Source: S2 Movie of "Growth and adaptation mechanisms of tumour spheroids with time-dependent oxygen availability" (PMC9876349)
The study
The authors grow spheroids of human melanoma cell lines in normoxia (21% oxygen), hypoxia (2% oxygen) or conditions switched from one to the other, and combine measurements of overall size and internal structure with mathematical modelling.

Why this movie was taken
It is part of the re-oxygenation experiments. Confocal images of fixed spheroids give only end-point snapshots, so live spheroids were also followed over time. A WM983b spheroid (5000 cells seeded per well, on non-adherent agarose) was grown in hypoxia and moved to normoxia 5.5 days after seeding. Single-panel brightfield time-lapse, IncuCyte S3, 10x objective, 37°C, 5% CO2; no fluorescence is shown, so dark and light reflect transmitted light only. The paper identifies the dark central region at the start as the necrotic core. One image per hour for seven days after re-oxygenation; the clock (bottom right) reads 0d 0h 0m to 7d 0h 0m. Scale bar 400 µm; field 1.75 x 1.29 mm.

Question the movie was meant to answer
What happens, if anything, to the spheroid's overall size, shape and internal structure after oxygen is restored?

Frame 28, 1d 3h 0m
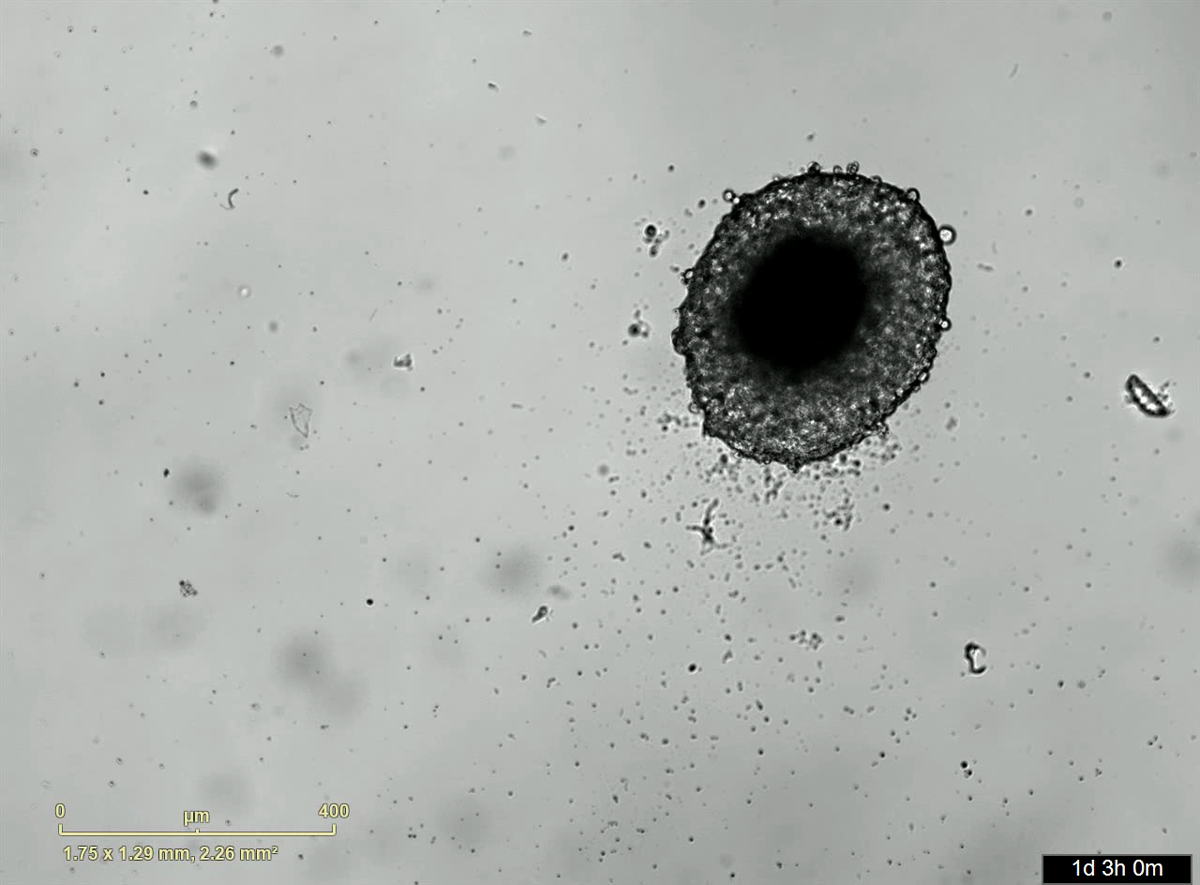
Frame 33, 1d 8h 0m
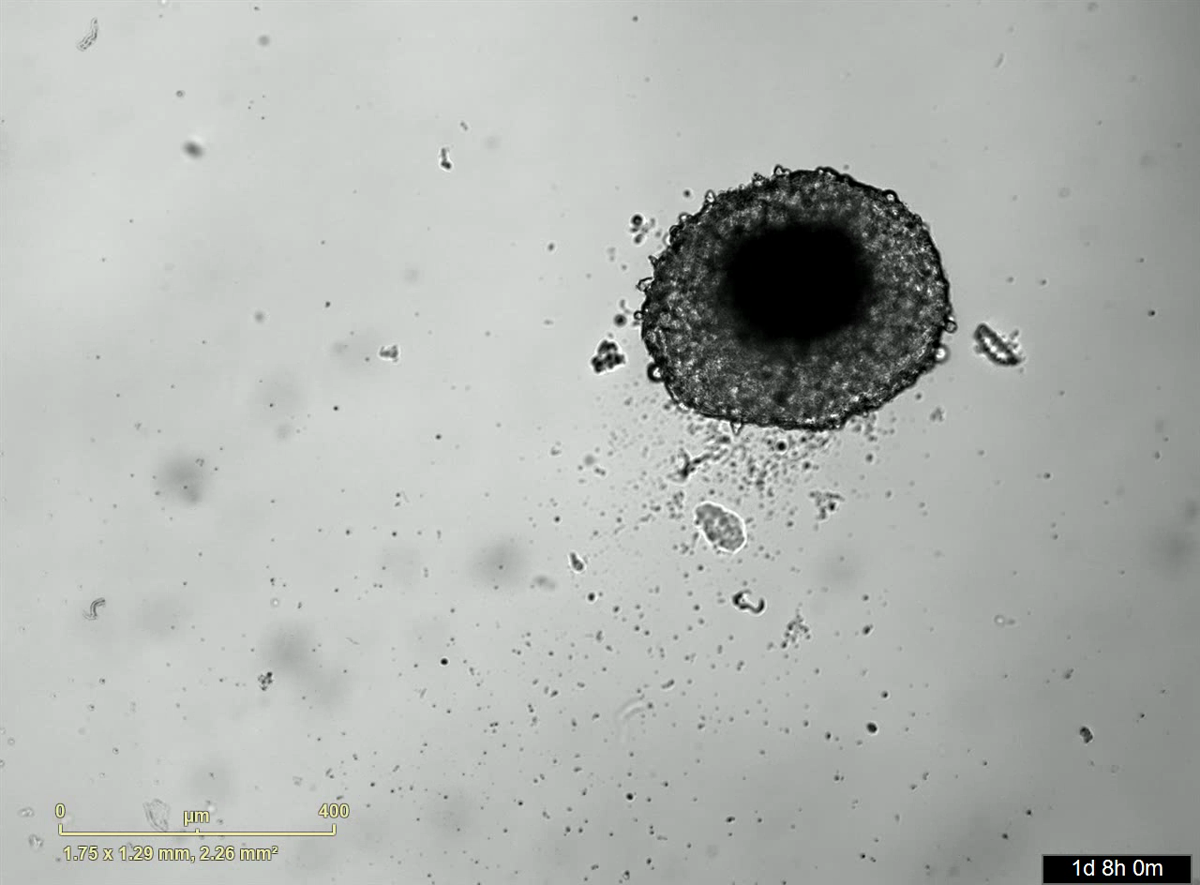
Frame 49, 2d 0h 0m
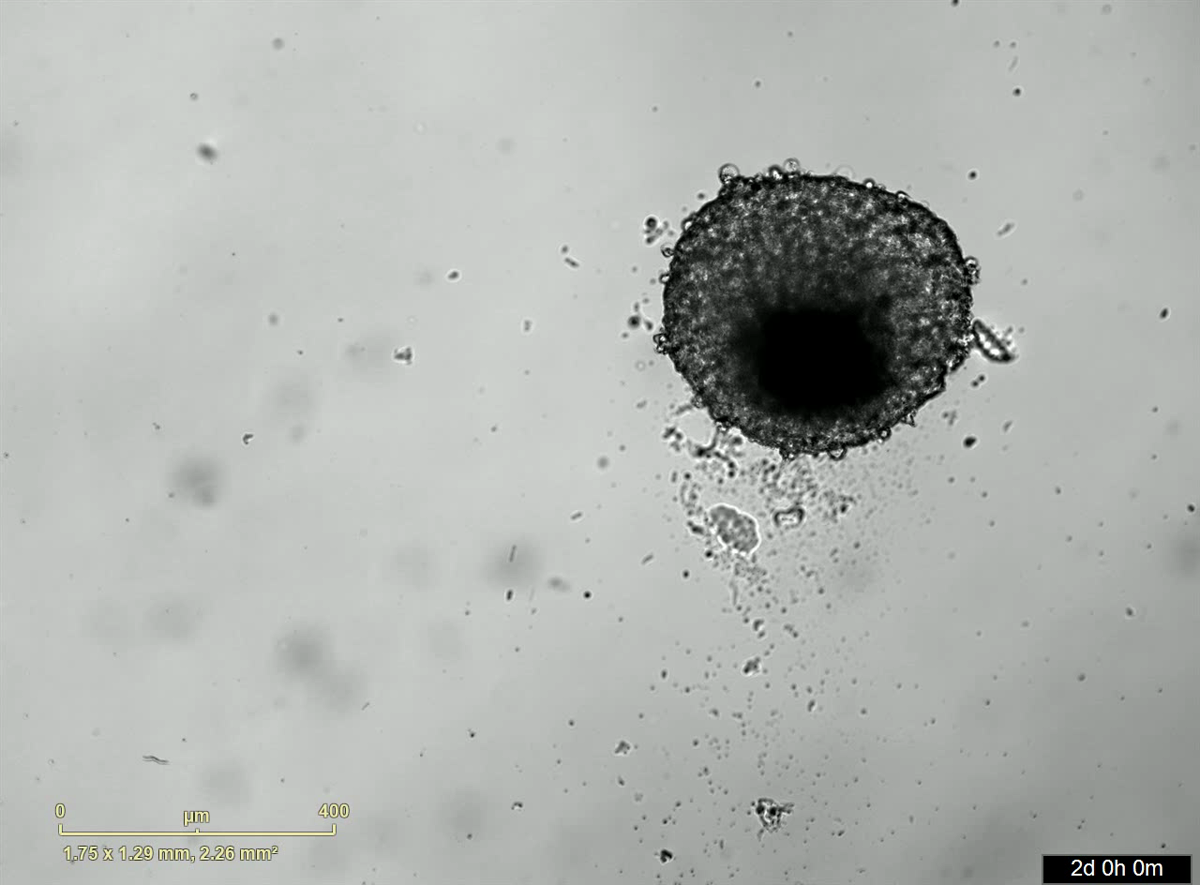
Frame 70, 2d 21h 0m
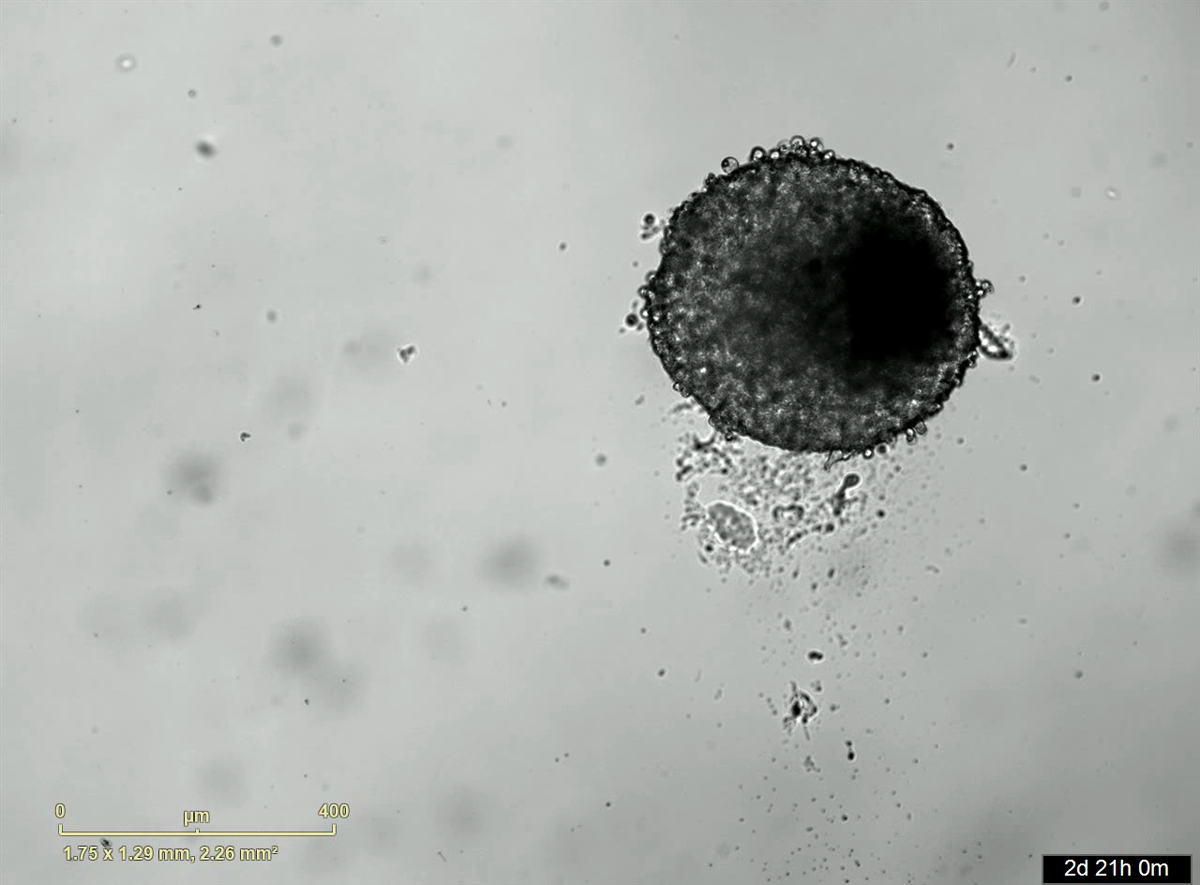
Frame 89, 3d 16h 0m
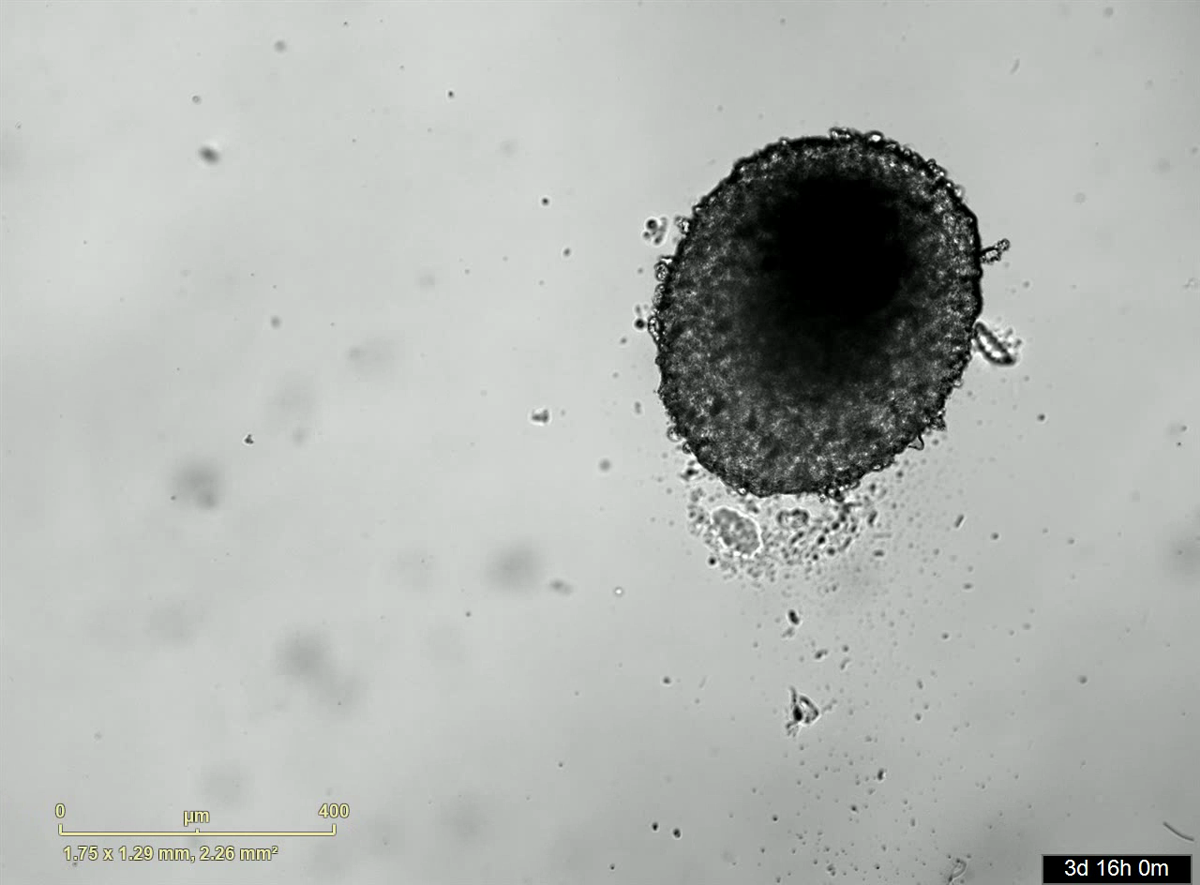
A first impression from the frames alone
The old core moves almost to the surface, then stays inside and is reburied. Seen: the core's offset from the centre grows smoothly from about 30 to 100 µm while the body turns, leaving only 35-50 µm of cover at 2d 21h. The cover then thickens to about 60-65 µm and later about 85 µm, and no release is visible. Background notes: in the companion movie (switched at 2.5 days) the core bulges out. Inference: expulsion may be a race between core displacement and growth of the covering tissue. Its outcome may depend on core size, spheroid size or time in hypoxia. Possible drivers include uneven growth of the rim, or sorting of living from dead material.

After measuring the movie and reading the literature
Dead core nears surface but is not expelled
In one older tumour ball given oxygen again, the dead centre drifted almost to the surface over three days and was not expelled; the ball then grew past it and a new dark centre merged with it, as the authors already describe.

Three tests the claim needs could not be run: three-dimensional tracking, live/dead labelling and perturbation. What follows is one spheroid in projection, and no cause is tested.

The observation is real. The old necrotic core drifts outward after oxygen returns. Its offset rises from 23 µm at frame 28 to 114 µm at frame 70, about 2.5 µm/h, and the thinnest tissue over it falls from about 75 to about 40 µm, or 27 µm at the loosest threshold. No free dark object larger than 36 µm appears in 169 frames.

The spheroid also turns. In frames 45-53 the core swings 193 degrees and the surrounding tissue, core masked out, turns 190 degrees, so that turn is in-plane. Hourly steps agree in 40 of 46 pairs up to frame 74, and 66 of 82 up to frame 110, but the overall core-masked correlation is nil because the mismatches are large. Some tilt is not excluded.

'Reburied' needs care. From frames 66-72 to 102-108 the core's outer edge moves out, from 192 to 222 µm, while the surface moves further (242 to 302 µm between frames 68 and 108). The cover first thickens because the spheroid outgrows the core. Against a pure outgrowth account, the dark edge then retreats to 192 µm by frames 115-121; return, break-up, infiltration and tilt all fit. A new central dark zone merges with the old core, so the later fall in measured offset is not simply inward motion.

In the 2.5-day movie the core breaks out around frame 41. At matched threshold and distance it moves at 5.6 versus 2.5 µm/h. Median cover over frames 2-13 is equal at 75 µm, although at frame 1 the older spheroid had the thinner cover (50 versus 73 µm) and its core fraction was larger (0.51 versus 0.42). A race fits but is confounded, one spheroid against one.

The source paper already reports the main finding and its size explanation, including merging with new central necrosis, in Figures 1l, 5m and 5n. Supplementary Figures D and E show, by eye, a detached core in 0 of 8 spheroids at 5.5 days and protrusion or exit in about 5-6 of 8 at 2.5 days; in two of the eight 5.5-day spheroids dark matter seems to reach the outline. Nine searches showed no other report. Cover and speed values are what remains, a small refinement.

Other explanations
1. Fixed off-centre core seen through changing tilt, about 10%. Against: the rise is nearly monotonic; the fast turn is in-plane (193 versus 190 degrees); two spheres of the frame-1 sizes would allow at most about 83 µm, below the 114 µm reached (inference). For: one projected view; the spheroid becomes elongated; 16 of 82 hourly texture steps do not match. A partial contribution is not excluded.

2. Segmentation or illumination artefact, about 3% for the rise. Three thresholds agree on the rise. For the later fall in offset this is partly right: old and new dark zones are counted together, so the 114 to 42 µm fall is not inward motion of the old core. The share due to merging was not measured.

3. Active return of the core inward, about 10%. Against: outer dark edge still moves outward to frames 102-108. For: it then retreats about 30 µm. Break-up of the outer core, infiltration and tilt fit equally well.

4. Unseen leakage of core material, about 5%. No large free dark object; fine debris lies below the spheroid from before the near-surface phase, and slow loss of small material cannot be excluded.

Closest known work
PMC9876349 (source; the only paper opened): same event, outcome and size/core-fraction explanation. Left as new: cover and speed measurements on one spheroid per condition, and the point that the cover first thickens by outgrowth.
Not opened, judged only from the abstract openings shown in searches: PMC6883080 (spheroids swell and shrink under cycling oxygen), PMC7455028 (model of cell flow from rim to core), PMC8786869 (spheroid structure across designs). None mentions core displacement in the part shown.
Nine searches showed no other report; this is limited to openly licensed titles and abstracts. The source authors say that, to their knowledge, core removal was not described before.

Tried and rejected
The first segmentation returned no output and was rewritten. One script failed on a data-structure error. Axis boundary values stop at frame 132. The first speed comparison mixed thresholds and was redone at matched thresholds. The r = 0.99 rotation result included core pixels; repeated with the core masked, it holds by count and by summed angle but not by overall correlation. My earlier claim that at least half of the later offset fall is merging was not measured and is withdrawn. At low resolution, dark matter seems to reach the outline in two of the eight 5.5-day spheroids of Fig E (columns 2 and 5), which is short of detachment but not a clean contrast. This movie's column in Fig E could not be identified. Frame 170 repeats frame 169.

